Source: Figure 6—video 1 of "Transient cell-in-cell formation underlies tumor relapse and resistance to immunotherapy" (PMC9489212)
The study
The authors study how tumor cells respond to attack by tumor-reactive T cells, in mice, in patient samples and in culture. They examine cell-in-cell structures, in which one tumor cell lies inside another, and ask how these relate to cell fusion and what signalling controls them.

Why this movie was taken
It is part of the test for cell fusion. B16F10 mouse melanoma cells carrying either a green or a red fluorescent label were incubated with gp100-reactive CD8+ T cells; the T cells were then washed away and the tumor cells were followed in culture. Single panel: fluorescence (green, and red shown as orange) over a transmitted-light image. The text linked to this movie describes cytosolic labels (Wasabi or tdTomato), but the paper also uses nuclear labels (H2B-GFP, H2B-tdTomato), and the colour here looks confined to compact, nucleus-like areas; which pair was used is unsure. No clock or scale bar is visible in the frames supplied; frame interval and scale are not stated.

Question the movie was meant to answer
What happens to a tumor cell-in-cell structure, and to the two colour labels in it, once the T cells are removed?

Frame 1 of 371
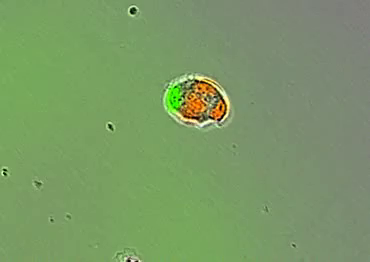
Melanoma cells under attack by gp100-reactive CD8+ T cells, which normally recognise a melanocyte peptide on MHC class I and kill with perforin and granzymes, have here packed together into one rounded cluster. In cell-in-cell structures generally, an inner cell lies in a vacuole of the outer cell's membrane, which could shield it from the T cells; the inner cell may later be digested, leave alive, or, if the membranes merge, fuse with its host. With the T cells washed away, the movie asks which of these happens, using tumor cells that carry either a green-fluorescent protein (Wasabi or H2B-GFP) or a tdTomato label.

At the start, the cells share one smooth, refractile outline with little spreading onto the dish, and no T cell is evident against them. The green-fluorescent protein fills one end, while tdTomato occupies two or three lobes divided by granular, unlabelled material, so the cluster probably holds at least three cells or nuclei. The two labels do not visibly mix. If they are cytosolic, intact membranes still separate the cells; if they are nuclear, separate nuclei could already share one cytoplasm, so fusion is not excluded. A single optical view also cannot establish which cell encloses which, or rule out tight adhesion.

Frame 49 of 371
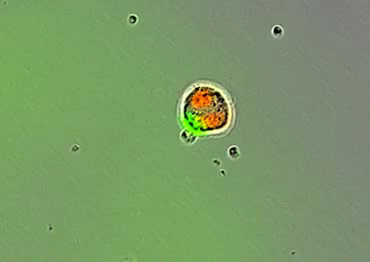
The melanoma cells are rounding into one smooth unit rather than separating. The notch beside the end tdTomato lobe is still visible at frame 17 but gone by frame 25, when only two tdTomato areas can be distinguished. The cluster's projected area falls by only about a tenth by frames 19-30 and recovers by 34-49, so this is rounding, not lasting compaction. Cadherin adhesion and contraction of cortical actomyosin probably drive it, as they do when one cell enters another in entosis. Because the loose cluster also turns, though, the third lobe may simply lie behind the others.

The green-fluorescent cell or nucleus stays at the edge, now as a crescent against the tdTomato material, and from about frame 25 the labels overlap along this border. Cytoplasmic mixing after fusion should spread both proteins throughout, which has not happened, so overlapping layers explain this more simply.

A small, granular, unlabelled body sits against the green-fluorescent side from frame 27. A similar one floats nearby at frame 25, so it probably arrived from outside; it could be a leftover T cell or a dead-cell fragment.

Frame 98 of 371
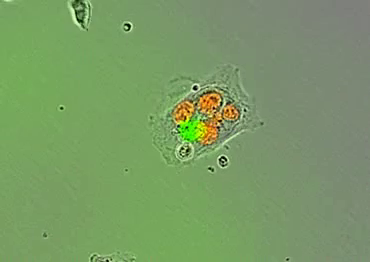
The tumor structure has survived and is reattaching: a pointed protrusion appears at frame 65, the body flattens by frame 73, and broad, thin lamellae surround it by frames 90-98. Integrin adhesion and actin polymerisation probably drive this. An unlabelled, pointed cell, probably a T cell, touches the group at 87 and is gone by 90.

Flattening exposes four main rounded tdTomato bodies beside the green-fluorescent one. The wide surrounding cytoplasm looks unlabelled, which favours nuclear H2B labels and makes these bodies nuclei. My earlier argument that fusion should spread both proteins throughout therefore no longer holds. One nucleus, at the end away from the green-fluorescent one, probably divides: it becomes a dense, bright bar at 75, a broad, dim disc at 79, and two smaller bodies from 83. A metaphase plate seen first from the side and then face-on, followed by separation, would explain this sequence. The tumor cells may thus already be cycling.

The nuclei lie in what looks like one continuous cytoplasm, as in a multinucleated cell, but boundaries between flattened cells could be invisible here. In a syncytium, newly made H2B should gradually enter every nucleus; the tdTomato nuclei clear of the green-fluorescent one show no green signal, so either sharing is absent or too little has accumulated. The persistent overlap with one of them could be stacking or exchange.

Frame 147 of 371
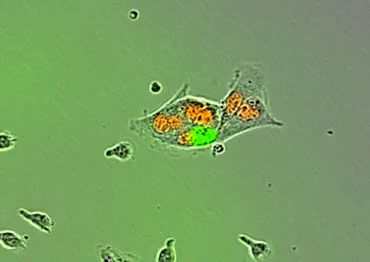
The tumor cells are dividing one after another, so they have regained enough health to cycle. The tdTomato nucleus overlapping the green-fluorescent one condenses into a plate at frame 102 and has separated into two compact masses by 105, one lying over the green-fluorescent nucleus. A second nucleus forms a metaphase plate inside its own rounded, refractile outline at 120 and splits into two bars by 124. The nucleus at the far edge breaks up at 128, lines up as a bar at 132, and has parted by 135, when refractile bulges rise around its chromosomes, as cortical actomyosin often makes late in mitosis. These chromosome shapes strongly support an H2B-tdTomato label.

My suggestion of one continuous cytoplasm now looks doubtful for at least part of the cluster: the divisions are staggered, whereas nuclei sharing cytoplasm often divide together, and two tdTomato nuclei at one end are set off behind a bright border by 139-147. The green-fluorescent nucleus stays undivided. The daughter that lay over it comes out on the other side by 132 without green signal, which favours stacking over exchange.

Small, tailed, unlabelled cells resembling residual T cells are now nearby, and one lies against a tumor protrusion at 135. A clump of debris carrying tdTomato floats past at 143, so some tumor cells elsewhere have died, but the cluster loses no nucleus.

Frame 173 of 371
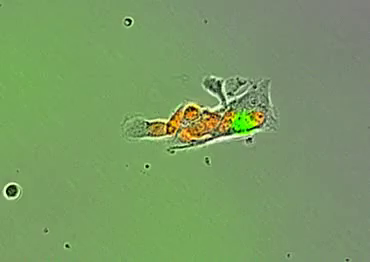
The tumor cells are crowding together again while some crawl outward. Broad ruffles spread from the end away from the green-fluorescent nucleus by frame 160, a rounded lobe extends there by frame 164, and a tdTomato nucleus lies in its narrow neck by frames 169-173. Rac-driven actin protrusion followed by myosin pulling the nucleus forward would explain this sequence. Borders now separate several tdTomato nuclei, further weakening the idea of one common cytoplasm.

The green-fluorescent nucleus comes clear of its tdTomato neighbour at frames 151-156, and that neighbour shows no green signal, supporting stacking over H2B exchange. It then shifts towards the cell with two tdTomato nuclei, lying between them by frame 173. It could have entered that cell, or its own cell may be sliding over or under it.

Tailed, probable T cells touch the cleft between the tumor cells at frames 151-160, and unlabelled bodies press there again at frame 173, so washing may have left some behind. No tumor cell visibly blebs or fragments, so contact has not yet led to evident killing.

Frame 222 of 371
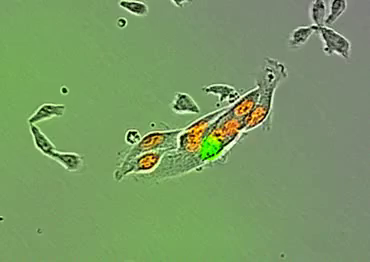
The tumor cells are separating and rejoining as they migrate: the cell squeezing outward at frame 173 is free and rounded by 181, respreads with one nucleus by 197, and is back against the group by 206 after a neighbour extends a broad lamella. Rounding without chromosome condensation points to lost adhesion, not mitosis.

Meanwhile, the green-fluorescent nucleus lies among tdTomato nuclei within one large, taut outline at frames 189-206, with no evident borders between them. This revives a shared cytoplasm locally, although an enclosed or overlying cell would look similar. The green-fluorescent nucleus is clearly larger than its tdTomato neighbours, but close to the size the tdTomato nuclei had before they divided, so it looks like an undivided nucleus rather than a whole enclosed cell. Only the tdTomato signal has formed chromosomes, so H2B-GFP is likely here but not proven. By frame 222 the surrounding body has narrowed and the green-fluorescent nucleus lies deformed at its edge, without clear release or label spread.

Unlabelled, probable T cells repeatedly touch the cluster and are numerous nearby at frame 222, perhaps through migration or proliferation, yet the cluster shows no evident killing.

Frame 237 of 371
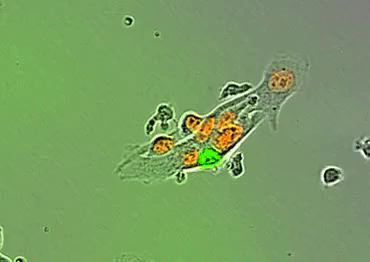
One tumor cell is crawling out of the cluster while the others regroup. A tdTomato nucleus advances into the leading protrusion by frame 229, and by 235-237 that cell has spread into a broad lamella, its nucleus rounder and dimmer as if flattened. A narrow waist still joins it to the cluster, so it pulls forward against adhesions that have not let go. At the opposite end, one tdTomato nucleus moves inward and bulges against the group by 237.

The green-fluorescent nucleus is compact and rounded, with dark spots like the nucleoli in its tdTomato neighbours, which further favours H2B-GFP over cytosolic Wasabi. By 235 it lies close beside one small tdTomato nucleus, perhaps in a shared cytoplasm, but a border could be hidden and neither nucleus clearly shows both labels.

Probable T cells come and go between frames, much faster than the tumor cells move. Several touch the cluster at 237, without visible tumor-cell blebbing, and paired round or dumbbell forms at 225 and 235 may be T cells dividing.

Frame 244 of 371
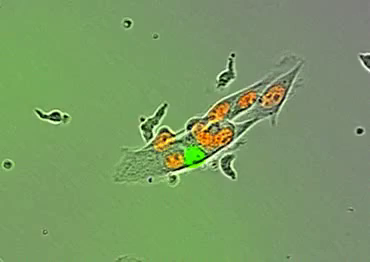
Tumor cells are streaming out along the side of the cluster opposite the green-fluorescent nucleus. One tdTomato nucleus enters the waist behind the leading cell by frame 241 and a second follows by 244, lining up in a narrow strand. A bright border now separates the leader from these nuclei as it draws in its broad lamella and becomes spindle-shaped. The waist therefore carries at least one other migrating cell, not only the leader's tail as I implied at 237. Actin protrusion and myosin-driven nuclear movement are the likely engines.

Meanwhile, the green-fluorescent nucleus and its small tdTomato neighbour shift together toward the opposite lamella, keeping their spacing. This favours one binucleate cell, as fusion would produce, although two adherent cells could also move together; neither nucleus shows both labels.

By 244, tdTomato nuclei curve around a rounded, unlabelled body. An internal vacuole, an engulfed or overlying cell, or a gap between nuclei could explain it. Probable T cells remain motile nearby without visible killing.

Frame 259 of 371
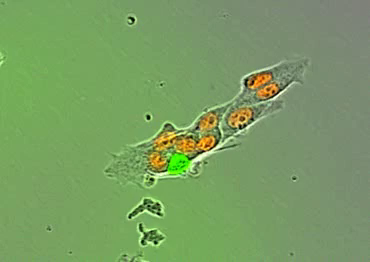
A tumor cell is overtaking the former leader. The two tdTomato nuclei that queued in the strand pass beside the leader's nucleus at frames 249-251. By 254-257 they share one outline behind a fresh lamella, while the leader lies alongside and behind, across a bright border. I described these nuclei at 244 as cells streaming out; they now look like one binucleate cell, perhaps from division without cytokinesis or fusion of same-label cells, though a border between them could be hidden.

In the cluster, the nuclei curved around the unlabelled body separate into three by 257 and the body is no longer distinct, so a gap or passing overlying cell fits better than a stable vacuole. At 259 the green-fluorescent nucleus sits among about five tdTomato nuclei with few visible borders, compatible with a syncytium, but still without clear label sharing.

Where a probable T cell touched the rear lamella at 249-251, small round bodies appear at 254, possibly a fragmenting T cell; the lamella survives.

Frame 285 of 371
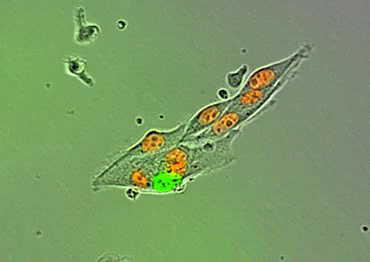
The group is resolving into separate cells, and this narrows down which nuclei could share cytoplasm with the green-fluorescent one. Bright borders outline a one-nucleus tdTomato cell and the former leader from about frame 268. The front pair of nuclei lines up in one narrow outline as its lamella tapers. No border is visible between them, so they may be one binucleate cell, but two tightly aligned cells would look the same. By 285 a faint line also seems to set off the upper tdTomato nucleus of the rear group.

That leaves the green-fluorescent nucleus and three tdTomato nuclei in one broad body, which spreads a new lamella beneath the former leader from 268-272. One tdTomato nucleus moves toward this lamella, then returns to press on its neighbour by 281-285. Such shuttling, probably by microtubule motors or actomyosin, suits a mixed syncytium. However, the curved edge around the middle nucleus at 276-281 could be a hidden membrane, and overlap at the green border still isn't clear H2B sharing.

Probable T cells brush the front cells without visible killing. A broken, brightly tdTomato-labelled clump, probably a dead tumor cell that floated in, sits at the front tip at 282-284 and is gone by 285; every nucleus of the group is still present.

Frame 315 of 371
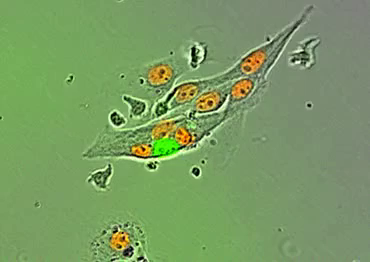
The rear body keeps the green-fluorescent nucleus and three tdTomato nuclei together while a neighbour leaves. The upper tdTomato nucleus I tentatively set off at 285 belongs to a separate cell: it peels from the group at 295-300 and by 315 lies in its own thin, spread cytoplasm. The other four nuclei stay in one outline even as the broad lamella retracts and the body tapers, which suits, without proving, a mixed syncytium.

The middle tdTomato nucleus carries some green signal at 290-295, but a small, faint green-fluorescent body emerges beside it by 300 and persists, so overlap explains this better than H2B sharing. That body could be a micronucleus, or a remnant of green-labelled material.

At the front, the paired nuclei part by 315 with a possible border between them, weakening my binucleate reading.

Probable T cells enter the cleft beside the departing cell, without evident killing. A granular tdTomato-labelled cell, possibly stressed, comes into fuller view below the group at 315; it has stayed at this place since early on and has not migrated in.

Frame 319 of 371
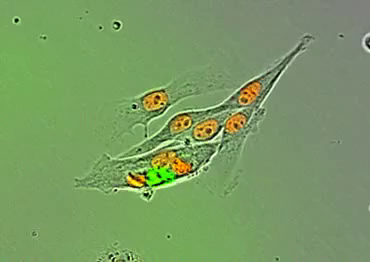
The rear body draws in and crowds its nuclei, without evidence that it is entering mitosis. At 315 the green-fluorescent nucleus was nearly smooth; at 319 dark, angular gaps cross it and the tdTomato nucleus on its outer side, while the tdTomato nucleus on its other side looks coarser. The middle nucleus is lobed and harder to judge. These gaps are equally dark over nuclei of either label, so they probably come from refraction in the transmitted light at folds, vesicles or edges in the squeezed body. Condensing H2B should instead make compact, brighter masses, as in the plates at 102 and 120, and the outer nucleus is no brighter. The body also hasn't rounded.

Nuclei in the neighbouring cells remain smooth ovals with clear nucleoli, so the change is local. It is seen in a single exposure. It therefore says little about whether these nuclei share cytoplasm and cyclin B-CDK1; rounding or metaphase plates would be needed for that.

The departed cell spreads thin lamellae, trailing a strand toward the group. The probable T cell in the cleft has gone without evident killing.

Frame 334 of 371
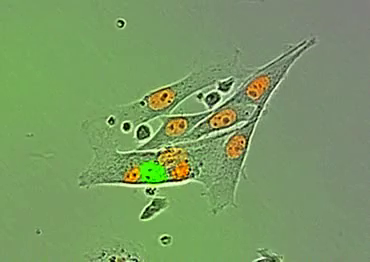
A front cell is dropping down beside the rear body, and this settles that the front pair were two cells. The lower nucleus of that pair moves into a thin lamella of its own from 327, and by 330-334 it lies in a broad, spread cell with a bright edge, apart from its former partner, which stays at the tip. My binucleate reading was therefore wrong: two aligned cells can share one outline here without a visible border, a caution for the rear body too.

The rear body's dark gaps have gone by 323, its nuclei again show nucleolus-like spots, and neither rounding nor metaphase plates follow. The four nuclei stay together, still without clear label sharing, while the middle one becomes coarsely reticulate by 331-334, perhaps from stress or overlying vesicles. The rear body's sharp rounded end, distinct through 329, is hard to trace by 334. The newcomer's lamella has probably slid over or under it; membrane fusion would look similar, but nothing shows mixing.

A bright border now divides the former leader from the one-nucleus cell beside it. Probable T cells occupy the clefts by 334 without visible killing.

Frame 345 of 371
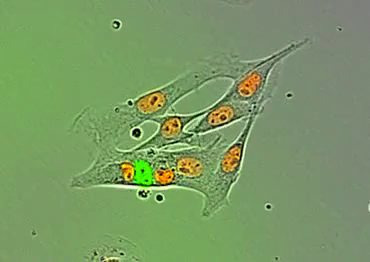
The middle tdTomato nucleus is leaving the cluster around the green-fluorescent nucleus, so the group I treated as one four-nucleus body may be smaller. It slides off its neighbour from 338, and by 343-345 lies clear in the broad lamella as a smooth oval with nucleoli. Its coarse texture at 334 therefore probably came from overlying vesicles or cytoplasm, not stress. It is flat and dim like the nuclei of the spread single cells, while the three left behind stay compact and bright. A thin cell slipping out from over or under the rear body would explain this, though long-range nuclear movement within a syncytium remains possible because no border is clear.

The cell that came down from the front pair narrows around its stretched nucleus, so the lamella I assigned to it at 334 may partly belong to this emerging cell. The green-fluorescent nucleus narrows between its two close tdTomato neighbours without clear label sharing; these three are now the best candidates for a mixed syncytium. Probable T cells vacate the front cleft by 338, with no visible tumor-cell killing.

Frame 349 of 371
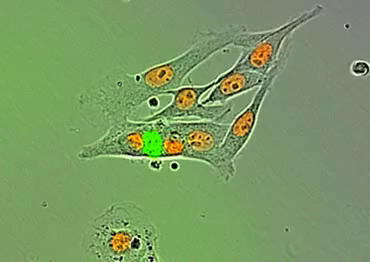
The cell that came down from the front pair is separating from the rear body, which makes the green-fluorescent nucleus's own compartment easier to define. A distinct border now runs beside that cell's nucleus, which moves slightly away, while the lamella at its foot retracts to a ragged tip, probably through actomyosin contraction and adhesion release. On the other side, the upper cell's thin lamella draws clear, leaving a bright edge along most of the rear body.

The pale tdTomato nucleus stays inside that outline and barely moves, so my reading at 345 that it was leaving was premature. Four nuclei may therefore share one cytoplasm after all, although its flatter, dimmer appearance still permits an overlapping thin cell. The green-fluorescent nucleus broadens slightly without clear label sharing.

The small round bodies beside it stay put, unlike the motile T cells seen earlier, suggesting dead cells or debris. No tumor cell is visibly being killed.

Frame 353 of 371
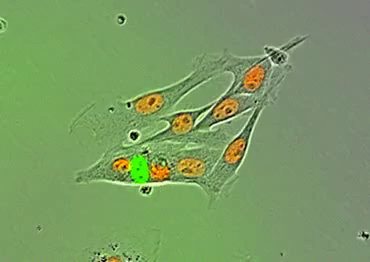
The rear body's neighbours are spreading again, so the compartment around the green-fluorescent nucleus is less clearly defined than at 349. A central tdTomato cell extends a thin granular lamella toward the cell that came down from the front pair, narrowing the gap between them. The bright edge along this side of the rear body breaks into short segments, probably because actin-driven protrusion brings the lamella against or over it; there is no sign that the membranes have merged.

Within the rear body, the green-fluorescent nucleus and its two compact tdTomato neighbours keep their order and close spacing while the tapered end draws in. The pale nucleus lies slightly farther off, which still doesn't separate a shared cytoplasm from an overlapping thin cell. The green-fluorescent nucleus narrows and keeps dark, nucleolus-like spots, without clear label sharing.

One of the two round bodies beneath it has gone, so my remark that they stay put was too broad. A probable T cell now touches the front process, without visible killing.

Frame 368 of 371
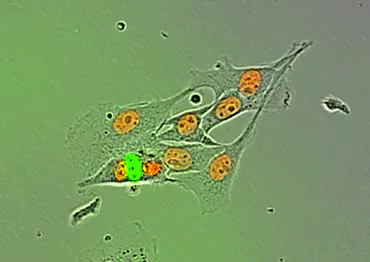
The cluster around the green-fluorescent nucleus is sorting into a three-nucleus body and a separate neighbour. The pale tdTomato nucleus stays close to the compact ones through 361, then shifts toward the central cells. By 365-368 a bright border divides it from the nearest compact tdTomato nucleus, and a notch opens in the lower margin between them. It therefore probably belongs to a thin, spread cell, so my suggestion at 349 that four nuclei share one cytoplasm now looks wrong.

The green-fluorescent nucleus and its two compact tdTomato neighbours draw closer within a narrow, dark, tapering body with no evident border between them. This is the clearest candidate yet for a mixed-label fused cell, although tightly adherent or enclosed cells remain possible. The outer tdTomato nucleus looks yellowish at 368, but it partly overlaps the green one, so H2B sharing isn't established.

The upper cell broadens its lamella against this body. Probable T cells visit the clefts at 358 and move on without visible killing.

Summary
Melanoma cells that have met tumor-reactive T cells can survive as a compact unit, then reattach, divide and disperse. At frame 1 a green-fluorescent compartment and two or three tdTomato compartments share one outline, which becomes smoothly rounded by about frame 25. From 65-98 the structure flattens and spreads lamellae, probably through integrin adhesion and actin polymerisation, exposing compact signals that look like H2B-labelled nuclei.

Four tdTomato nuclei can then be counted, and each divides once: one probably at 75-83, and three clearly at 102-105, 120-124 and 132-135. Those cells have resumed cycling, and eight tdTomato nuclei remain at the end, so none has been lost. Tumor cells repeatedly crawl out and rejoin (160-259), and from 268 bright borders resolve single-nucleus tdTomato cells. By 368 six such nuclei lie in spread cells. The green-fluorescent nucleus neither visibly divides nor leaves; it ends between two compact tdTomato nuclei in one narrow body. Two shared-cytoplasm readings, the binucleate front cell and four nuclei in one rear body, failed as borders appeared. Probable T cells visit throughout without evident killing in the cluster, although dead tdTomato-labelled debris drifts past at 143 and 282.

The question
The movie answers this partly. After T-cell removal the structure opens and yields living, dividing tdTomato cells. Because the first frames don't show which cell was inside, I can't say that an inner cell was released; no separate green-labelled cell emerges. Release is plausible: in entosis of breast cell lines, 12-18% of inner cells eventually escaped (PMC9102690). The labels remain largely distinct throughout. Mixed tints at 290-295 and 368 coincide with overlap, and the green signal of the outer compact nucleus, relative to its tdTomato, does not rise from 304 to 368. The three-nucleus body at 365-368 is compatible with fusion, but so are adherent or enclosed cells. If both labels are H2B, prolonged shared cytoplasm should eventually mix them, so their separation weighs against long-standing fusion. That argument isn't absolute: in a fungal heterokaryon, linker histone H1 passed between some nuclei and not others (PMC6095493). The movie supports survival and dispersal better than fusion.

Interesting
1. The green-fluorescent nucleus never visibly divides while all four tdTomato nuclei do. It also stays large, well above the average area of the later tdTomato nuclei, although its saturated signal may exaggerate this. Its cell may be arrested by T-cell damage, confinement or polyploidy. I am fairly confident of the difference, but it is one nucleus. FUCCI reporters, EdU and γH2AX staining across many structures, with labels swapped, would test this.

2. The two tdTomato nuclei beside it are brighter than those of spread cells (334-368); the outer one also looks smallest, though partly hidden, while the other is about the size of the smallest spread-cell nucleus. A small green-fluorescent body appears near them at 300. Limited spreading could explain bright, compact nuclei; missegregation or damage could explain both. Confidence is moderate for brightness, low for cause. Confocal imaging with membrane, lamin and DNA labels would show ploidy, micronuclei and hidden borders.

3. Probable T cells contact tumor cells repeatedly without visible killing. The survivors may have lost gp100 or MHC class I, or the T cells may be exhausted. T-cell identity is uncertain. CD8 labelling, calcium imaging and adding gp100 peptide or fresh T cells would separate these possibilities.

